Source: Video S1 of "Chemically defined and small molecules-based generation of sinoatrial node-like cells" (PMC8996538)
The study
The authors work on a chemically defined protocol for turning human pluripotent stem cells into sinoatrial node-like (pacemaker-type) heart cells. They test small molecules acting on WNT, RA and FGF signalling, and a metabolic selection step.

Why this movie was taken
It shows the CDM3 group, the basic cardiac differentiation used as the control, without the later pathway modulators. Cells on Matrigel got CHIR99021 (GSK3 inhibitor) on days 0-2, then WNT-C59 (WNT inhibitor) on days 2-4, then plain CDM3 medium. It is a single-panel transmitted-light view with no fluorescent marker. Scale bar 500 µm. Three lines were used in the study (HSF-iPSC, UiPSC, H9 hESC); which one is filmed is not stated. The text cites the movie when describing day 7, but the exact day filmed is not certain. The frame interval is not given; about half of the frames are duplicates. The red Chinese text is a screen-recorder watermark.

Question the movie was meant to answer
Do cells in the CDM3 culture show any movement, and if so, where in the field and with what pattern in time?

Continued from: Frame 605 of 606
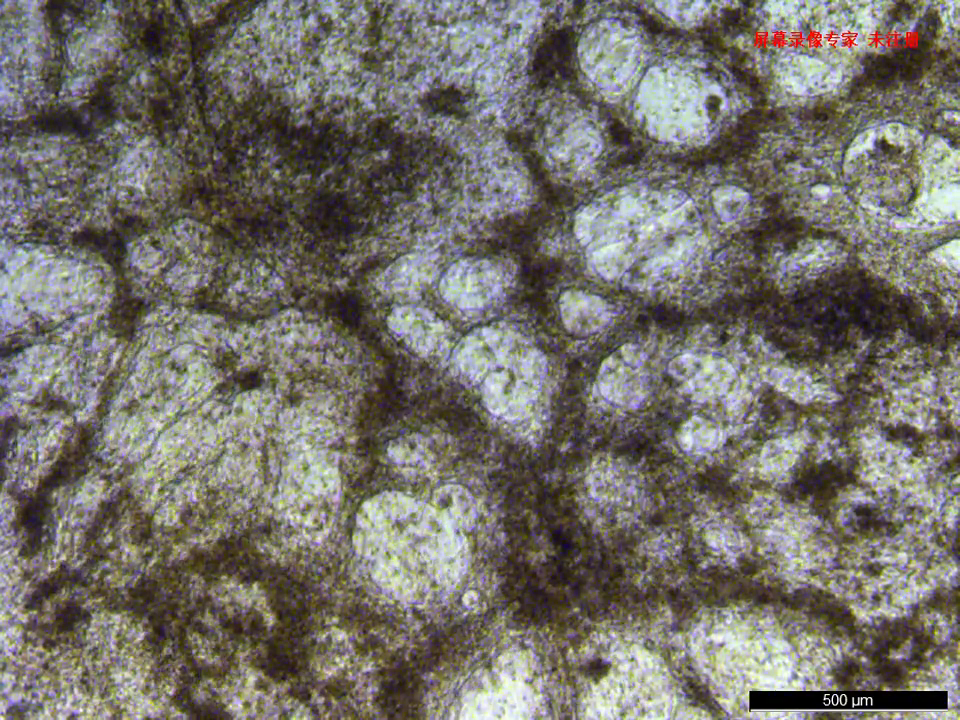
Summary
A WNT pulse steers pluripotent cells to mesoderm, and the later WNT block lets mesoderm become cardiac. In cardiomyocytes, depolarisation lets in calcium, the sarcoplasmic reticulum releases more, and myosin shortens sarcomeres. Relaxation follows as calcium is cleared. Adhesion and matrix carry the force to neighbours. This is known physiology. The movie shows only motion.

From the first frame the culture is a network of dense ridges around thinner areas. Contraction begins by frame 3; by frame 7 the oval area and its triangular and rounded neighbours are pulled 4–6 µm toward the ridge bordering the striated sheet, and the sheet is pulled about 4 µm at a steep angle to them. The tissue stays pulled at frame 9 and has sprung back by frame 13. This cycle repeats 51 times, about every 11.9 frames, and the last view ends at frame 605 halfway through relaxation. Resting outlines shift by less than about 1 µm over the whole movie and beat size doesn't change, so the strain is mostly elastic.

A dark clump also slides from the oval, across the ridge, over a corner of the rounded area below and out past its rim. Its departure explains the oval's clearing.

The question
Yes, this CDM3 culture moves. Where: most of the field moves, not one patch. The largest movements, up to about 9–10 µm, lie around the oval and the rounded areas beyond it; the striated sheet and the large rounded area beside it move 4–5 µm, the far edge about 4 µm, and the dense dark area that adjoins the sheet only about 2 µm. Movements converge on that dense area. Pattern in time: regular beats, spaced 11.9 ± 0.4 frames, with no significant change in rate or size. Well-resolved regions beat one for one and start to move within about one frame of each other, so no travelling wave can be seen; in mature cardiomyocyte sheets conduction at about 0.2 m/s (PMC7511828) would cross this field within about 12 ms. Pull and release take similar times, and the tissue is displaced for slightly more than half of each cycle, so calling the pulled state contraction rests on the convergence rather than on speed. Beats per minute remain unknown without the frame interval, and pacemaker identity cannot be read here. In the study's PBC movie, by contrast, beats come at uneven intervals and no single displacement pattern dominates, which fits its description as multi-point pacing, although one movie of each cannot establish a group difference.

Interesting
First, the dark clump travels about 400 µm over the movie and crosses the ridge without stopping. It also swings about 5 µm with each beat, as the tissue does, so it probably lies on the surface or in the thin layer of medium dragged along with it, rather than floating freely well above. Some 8 µm per beat is too fast for crawling. Shed cells or debris fit best; I am fairly confident. Focusing through the layers and a viability dye would test this.

Second, tissue on both sides of the inner dark strand moves the same way, while the sheet moves in from another side. The main shortening cells may lie around the dense area next to the sheet, where tissue shrinks by a few percent, leaving thinner areas as passive strain markers. I am moderately unsure, because uneven stiffness could do the same. Calcium imaging and troponin T staining combined with the displacement map would separate these.

Third, the striated sheet beats in step with the rest. It may contain coupled cardiomyocytes, or be inert tissue pulled by neighbours. Its movement is clear and its cause is not. Voltage imaging, with cardiac and fibroblast markers and connexin 43, or cutting the sheet free, would show whether it is excited itself.

